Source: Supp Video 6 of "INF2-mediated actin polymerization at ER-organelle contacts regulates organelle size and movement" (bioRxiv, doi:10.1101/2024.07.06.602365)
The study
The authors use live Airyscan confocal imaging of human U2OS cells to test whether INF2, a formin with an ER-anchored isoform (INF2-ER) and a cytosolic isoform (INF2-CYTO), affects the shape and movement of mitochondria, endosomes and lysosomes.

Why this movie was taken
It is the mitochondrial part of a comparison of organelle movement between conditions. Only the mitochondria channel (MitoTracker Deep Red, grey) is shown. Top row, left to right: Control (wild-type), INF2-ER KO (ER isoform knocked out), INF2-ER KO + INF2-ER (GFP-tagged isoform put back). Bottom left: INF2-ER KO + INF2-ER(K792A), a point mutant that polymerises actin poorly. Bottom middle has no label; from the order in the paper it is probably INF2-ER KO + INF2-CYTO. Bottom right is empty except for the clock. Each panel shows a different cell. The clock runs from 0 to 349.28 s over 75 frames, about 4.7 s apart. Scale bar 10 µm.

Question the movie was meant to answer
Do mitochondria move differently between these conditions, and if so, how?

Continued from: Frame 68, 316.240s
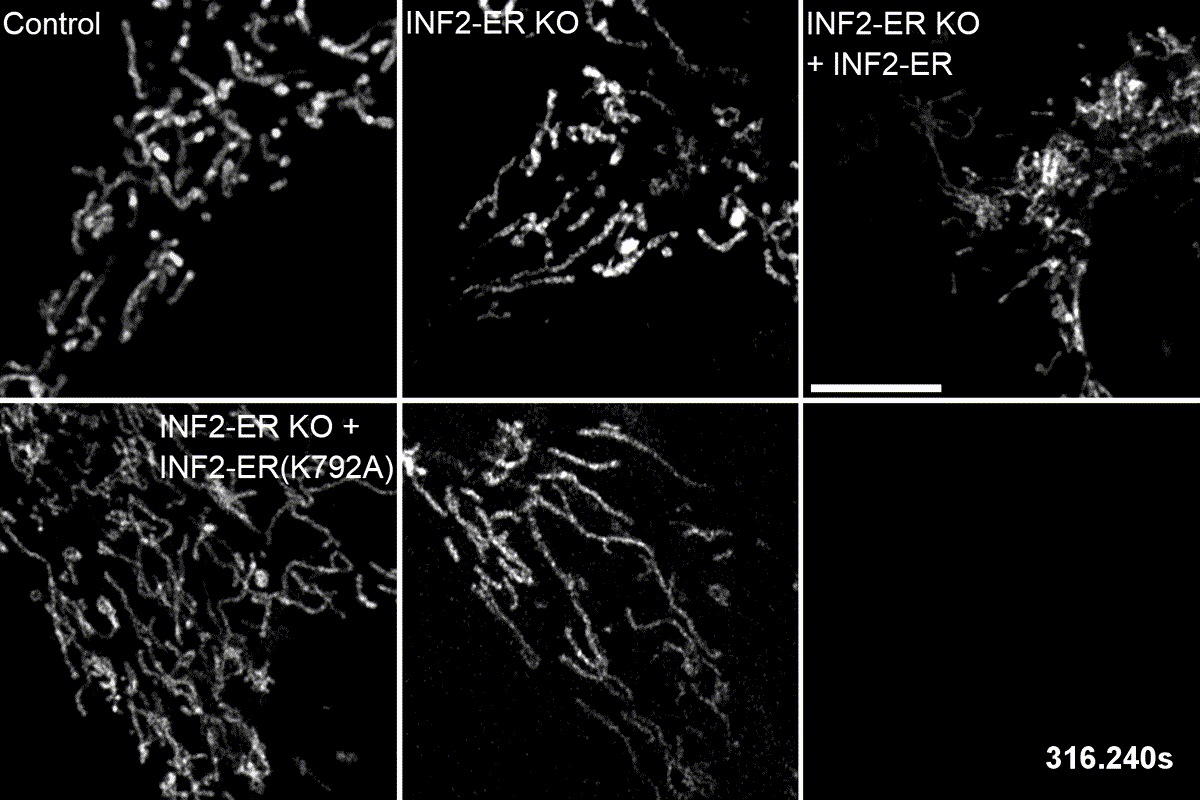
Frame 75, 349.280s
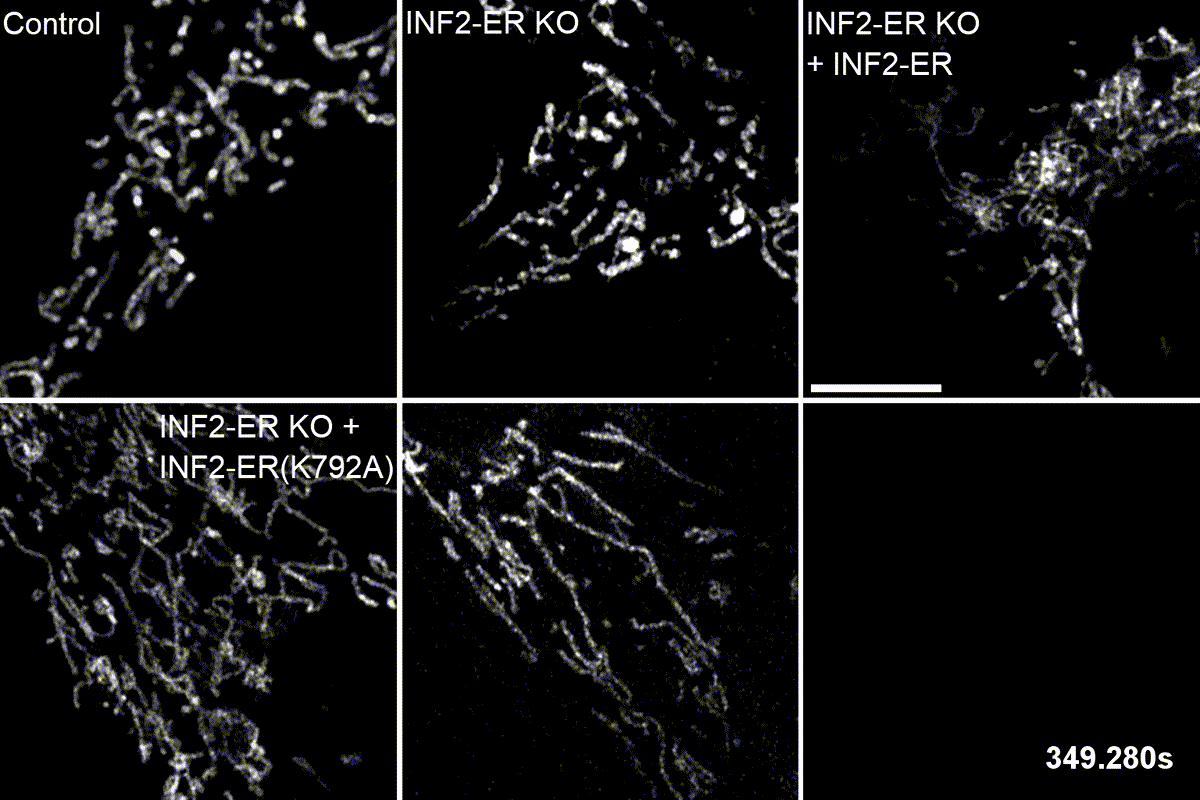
Mitochondria in the INF2-ER KO cell continue to extend, meet and separate, rather than settling into a stable network. Several tubules send fine ends toward the periphery, probably drawn out by kinesin along microtubules. The Y-shaped outer tubule straightens as its side branch merges into the shaft by about 335–340 s; its inner end touches the thicker inner piece at about 345 s and is clear of it by 349 s. So brief a contact looks like a touch without fusion, not like the division of one tubule. The side strand beyond the long peripheral tubule remains separate, though stretched and patchy, which makes lasting separation more likely. Nearby, the diffuse interior cluster resolves into discrete pieces, by spreading or entering focus.

In the probable INF2-CYTO cell, the outermost tubule's two parts keep drawing apart, to about 5 µm by 335 s, and a knot of tubules straightens. K792A tubules keep bending and looping while the whole network drifts slowly as one. Control tubules mostly adjust in place, and the rescue's masses loosen slightly but hold position. Over the whole movie the KO cell reorganises most, fitting restraint by INF2-ER-dependent actin, whereas K792A mitochondria move about as much as the control's. One cell per condition, with different shapes and crowding, cannot establish that cause.

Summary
Mitochondria in these cells are tubules pulled and bent by forces, probably from microtubule motors, and probably held back by tethers and crowding. INF2 on the ER can polymerise actin that might add restraint or drive division. Across all conditions, mitochondria mainly reshape locally. The clearest exception is in the control, where one small mitochondrion runs 5.5 µm in 19 s (57–76 s).

The INF2-ER KO cell reorganises most. Its short tubules repeatedly line up and part. Its long peripheral tubule comes away from the central clumps at about 146–160 s and then lies alongside a tubule reaching out from them, the two overlapping for several micrometres by 269 s. A straightened row separates by 226 s, nearly closes at 278 s and opens again.

The probable INF2-CYTO cell shows the best candidate for division: its outermost tubule kinks and breaks at about 200 s, and the gap grows to about 5 µm by 335 s. Control tubules also part at 165–170 s, and a K792A tubule at about 305 s. The rescue's masses persist while its outlying threads gather into a tuft. Actin, microtubules, ER and Drp1 were not imaged.

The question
Partly. Mitochondria move more in the INF2-ER KO cell than in any other panel. Estimated from how fast the pattern changes after whole-cell drift is removed, they shift about 0.57 µm in 47 s, against 0.45 in the control, 0.41 in the rescue, 0.38 in K792A and 0.42 in the probable INF2-CYTO cell. The difference is mostly in reshaping and local displacement, not long-range transport.

The rescue's low value fits INF2-ER restoring restraint. The K792A cell does not show that this needs actin polymerisation: its network drifts as a whole, and beyond that its mitochondria move no more than the control's. The study's own legend says that loss of INF2 increases mitochondrial mobility, and the KO cell agrees. However, control cells in two companion movies gave 0.28 and 0.55 µm by the same estimate, so ordinary variation between cells is nearly as large as the difference here. One cell per condition cannot establish an effect or its cause.

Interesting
1. The outermost tubule of the probable INF2-CYTO cell breaks at a kink and its two parts keep separating for over two minutes. Lasting separation is fairly certain; division by Drp1, and motors pulling the parts away, are guesses. If the cell lacks INF2-ER, another source of constriction must suffice. Image Drp1, ER and actin together, and compare division rates across many cells.

2. Two bright clumps in the KO cell move only about 1 µm, roughly matching that cell's overall drift, while attached or adjacent tubules rearrange. They could be swollen mitochondria, stacked tubules or tethered hubs. Persistence is fairly certain, identity is not. Use z-stacks, matrix and outer-membrane markers, and electron microscopy, with a low-light control for phototoxicity.

3. The rescue cell's thin outlying threads move more than its dense masses (about 0.5 against 0.3 µm in 47 s) and gather into a tuft from about 227 s. Motors may draw them in, or INF2-ER level may alter the layout; the most distant threads may simply leave focus. Confidence is low from one cell. Relate thread layout to GFP level across many cells, with and without dynein or kinesin-1 inhibition.

